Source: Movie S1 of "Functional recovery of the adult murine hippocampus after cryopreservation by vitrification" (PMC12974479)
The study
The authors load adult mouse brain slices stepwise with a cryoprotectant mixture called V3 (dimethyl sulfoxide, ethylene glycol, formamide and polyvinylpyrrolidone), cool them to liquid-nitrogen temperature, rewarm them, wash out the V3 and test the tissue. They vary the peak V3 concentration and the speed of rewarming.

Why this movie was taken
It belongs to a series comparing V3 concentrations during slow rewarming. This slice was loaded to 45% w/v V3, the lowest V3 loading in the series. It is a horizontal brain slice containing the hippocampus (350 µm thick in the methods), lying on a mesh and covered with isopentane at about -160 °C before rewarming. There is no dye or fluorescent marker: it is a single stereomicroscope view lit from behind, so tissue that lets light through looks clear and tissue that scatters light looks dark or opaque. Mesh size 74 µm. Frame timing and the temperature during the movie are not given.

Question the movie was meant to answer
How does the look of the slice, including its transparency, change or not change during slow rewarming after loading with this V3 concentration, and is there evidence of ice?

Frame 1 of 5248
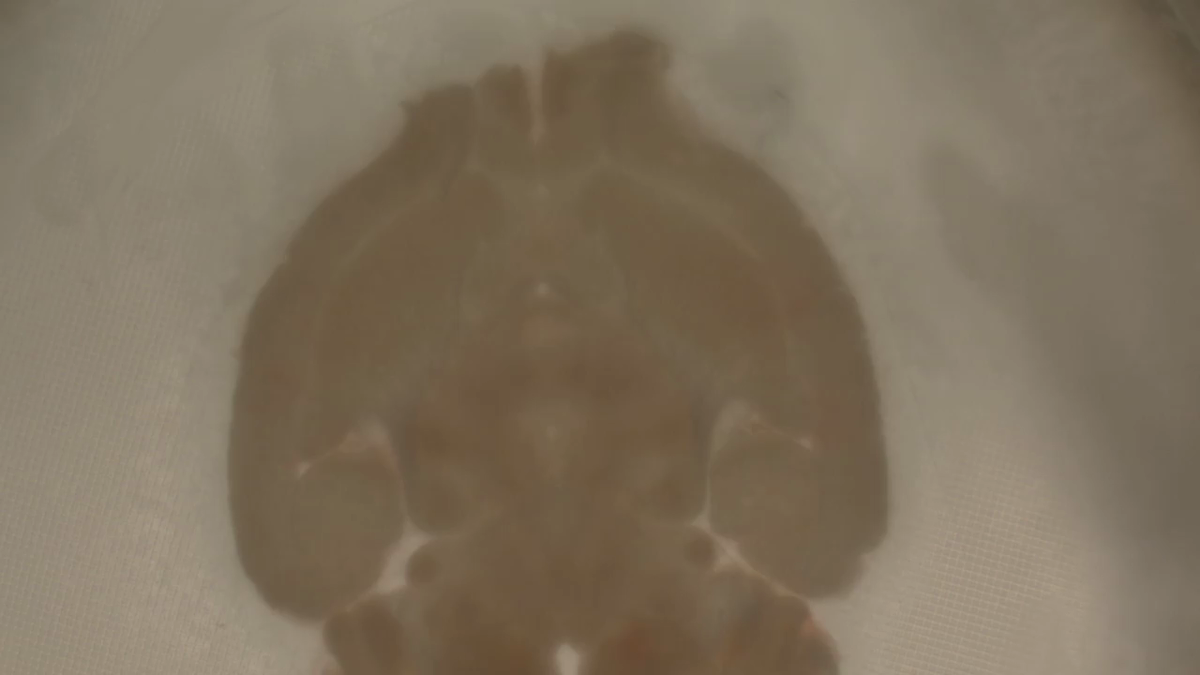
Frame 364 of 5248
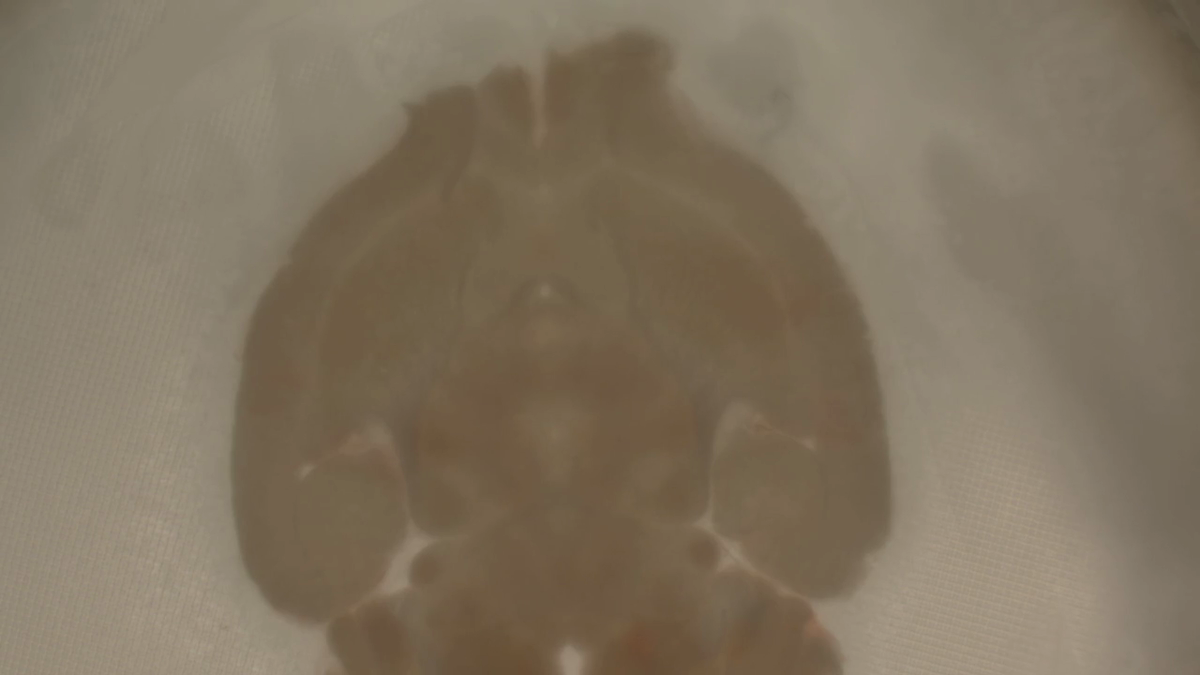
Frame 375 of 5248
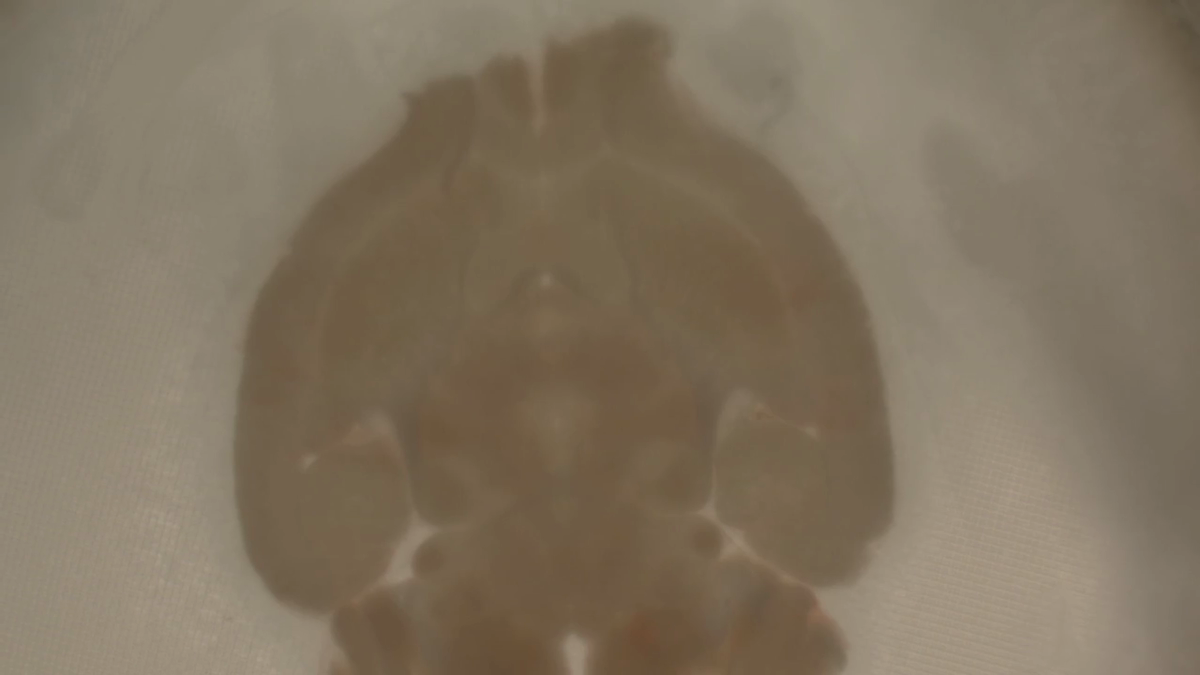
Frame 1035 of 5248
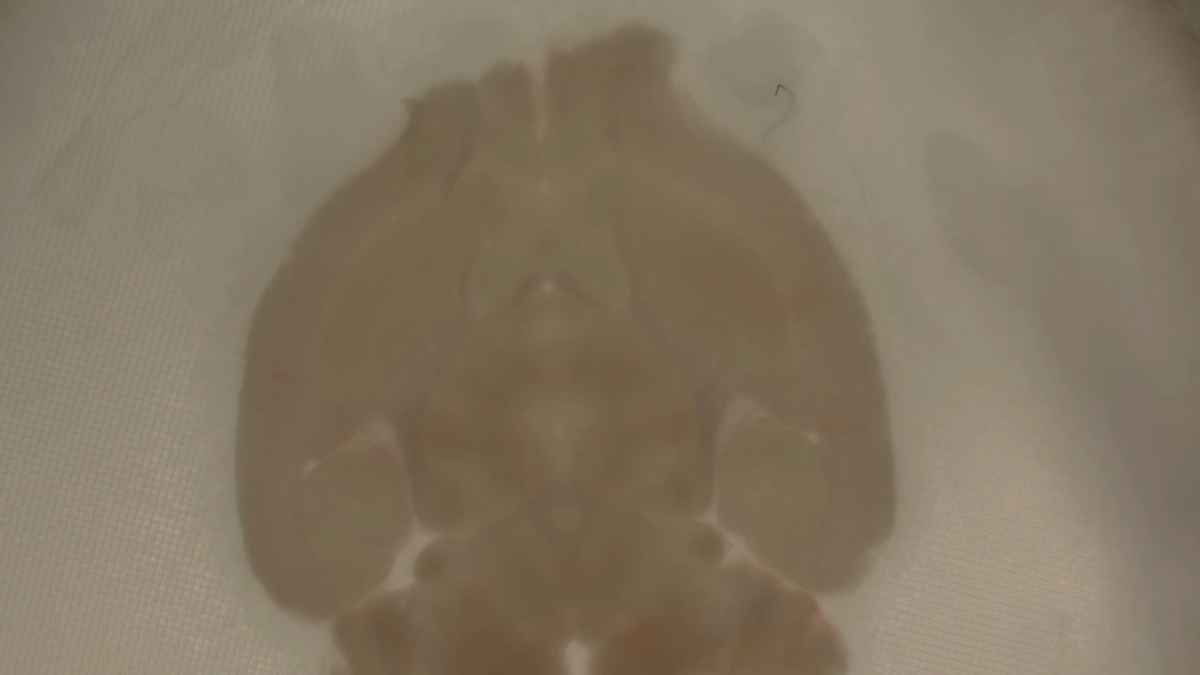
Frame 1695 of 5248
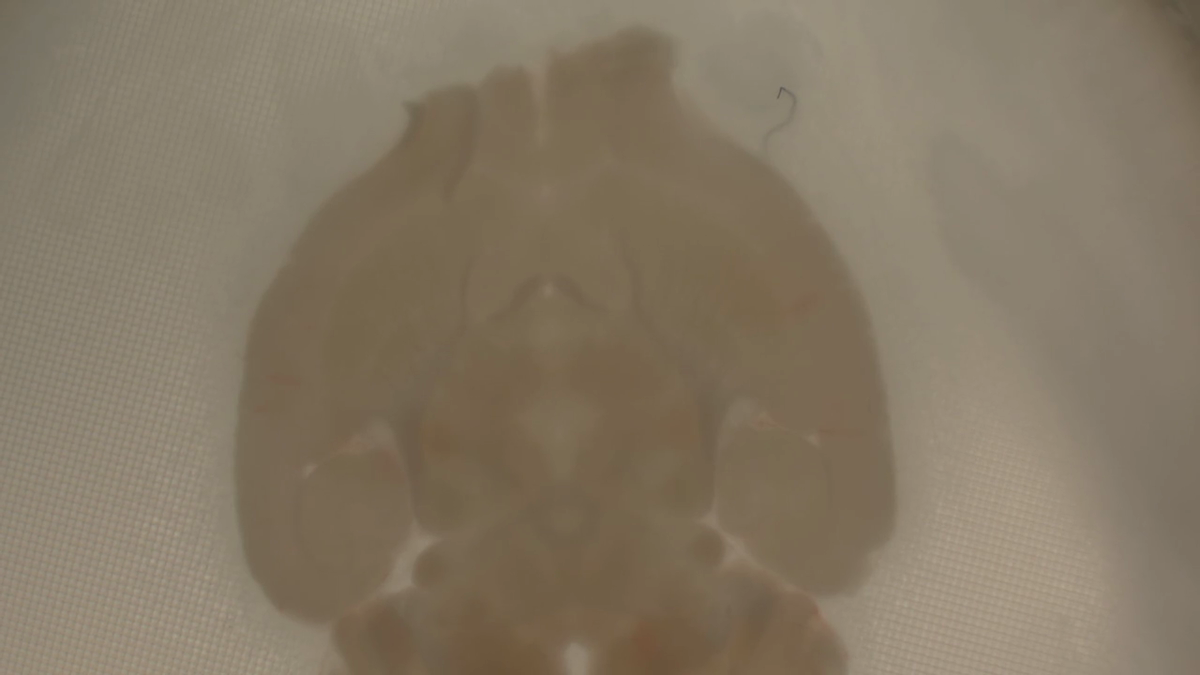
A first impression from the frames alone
Grey-white contrast passes through a null and reverses without an opaque front. Seen: tracts start paler than cortex and striatum, contrast is nearly lost around frames 1695-2355, and striatal bundles, septal borders and capsule end darker than grey matter. No whitening front crosses the tissue. Inference: ice was present from the start and scattered more in water-rich grey matter, and its melting left myelin as the main scatterer. If so, the sign of the contrast is a label-free readout of ice that works even when no crystallisation event is recorded. A change in refractive-index match between V3-water and lipid could contribute.

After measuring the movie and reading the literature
Frozen brain tracts look pale, melted ones dark
In four mouse brain slices that contained ice, a white-matter sheet under the cortex let through more light than its surroundings while frozen and less after melting, but other bundles behaved differently, and ice was never measured directly.

What is untested comes first: no temperature or ice measurement accompanies these movies, and no external capsule was measured both glassy and frozen. Ice is taken from the authors' captions.

Backlit brain tissue normally shows myelinated tracts darker than grey matter (established knowledge). In this 45% V3 slice the opposite holds at the start. The external capsule is a pale band where a dark line later appears, and the internal capsule is brighter than cortex, striatum and thalamus. By frame 3673 five of five internal-capsule comparisons and the right external capsule have reversed. The left external capsule falls towards zero and turns negative only on a narrow measure that is not sign-safe. Across four frozen slices, six of six measured external capsules are pale while frozen and five of six are clearly darker than their flanks at the end.

The change comes mainly from grey matter. Right cortex brightens by 25% and striatum by 11-15%, while the internal capsule stays near 93 grey levels and nearby mesh dims. It is not one event: crossings run from about frame 520 to 2540, and a thin dark right capsule line is sustained only from about 2830.

Is ice the cause? The captions say this slice crystallised completely during cooling. The best test follows one tract. In S3 the right alveus is dark while its side is clear, loses that line when the side freezes, and is dark again after melting. It shows loss of darkness rather than clear paleness. S2 and the 0% slice of S12 repeat the capsule reversal, and the glassy 65% slice keeps a dark alveus. Fig. S3 shows the same 45% slice dark-tracted before cooling. These make a purely temperature-driven index match unlikely.

Evidence against a general rule: the 0% alveus looks dark while its capsule is pale, some tracts look dark in frozen tissue, the S3 left capsule is ambiguous at frame 351, and several measured peaks sit at the edge of the search window. A pale capsule suggests ice; a dark tract does not exclude it.

Why grey matter dims more is open: less freezable water in myelin, different ice texture, or freeze-concentrated cryoprotectant. Slow cryoprotectant entry into white matter would predict the reverse.

The paper pictures this in Fig. S3 and partly in S4, but the text read describes only whole-slice transparency. Light loss on freezing is known from skin. Eight limited searches found no grey-white reversal. Temperature-logged cooling with Raman or X-ray ice detection would settle it.

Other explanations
1) Refractive-index match between V3-water and lipid that depends on temperature, without ice: about 10%. Against: S3 holds clear, dark-tracted and frozen, pale-tracted tissue in one slice (different tracts); the S3 alveus loses its dark line as that side freezes; the 0% slice has no V3; 59% glass at -160 °C is dark-tracted in Fig. S3 C2 (by eye). Not excluded as a modifier: freeze-concentrated V3 approaching myelin's index (inference).
2) Different ice texture (crystal size, ice oriented between fibres) rather than less ice in white matter: about 35% as the mechanism of the grey-white difference. Untested; the movie cannot separate it.
3) Uneven V3 loading: about 5% as main cause. Against: the 0% slice also reverses. White matter loads cryoprotectant more slowly in fixed human brain (PMC13502592), which would predict more ice there.
4) Exposure, focus, drift or surface frost: about 5-10%. Against: opposite signs at the same place and repeats in other movies. Blur widens the pale band, and the cut near frame 370 alters its size, so values and null frames are approximate.

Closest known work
Nearest opened: PMC12974479 (source, passages and figures): same slices and the reversal is visible in Fig. S3 A, unremarked; what remains new is the measured sign change, its tract-by-tract timing and the frozen/clear comparison. PMC10007682 (opened, passages): frozen skin transmits less and backscatters more, returning on thaw; same general physics, no brain and no sign reversal between tissues. PMC13502592 (opened, passages): ice voids in white but not grey matter of under-loaded fixed human brain; no live optical imaging, and points the opposite way on where ice forms. PMC4807075 (opened, passages): frozen Visible Human brain images; passages give no frozen-versus-thawed sign. PMC6393517 (title and opening only): regional optical clearing, no ice. Eight searches found no report of this reversal. They match only titles and abstracts of open papers, so older cryobiology or frozen block-face work may contain it.

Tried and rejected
Single null at 1695-2355: rejected, crossings spread from about 520 to 2540. Phase-correlation registration gave unreliable jumps; slice edges and fixed paths with an offset search were used. Left-capsule fixed path does not cross zero. Left narrow-line minimum triggers falsely at frame 1. Extremum search is biased and several extrema sit at its edge, including an opposite-sign pick in S3 left at frame 351. Index match without ice as main cause: judged unlikely, not excluded. S7 was not measured.

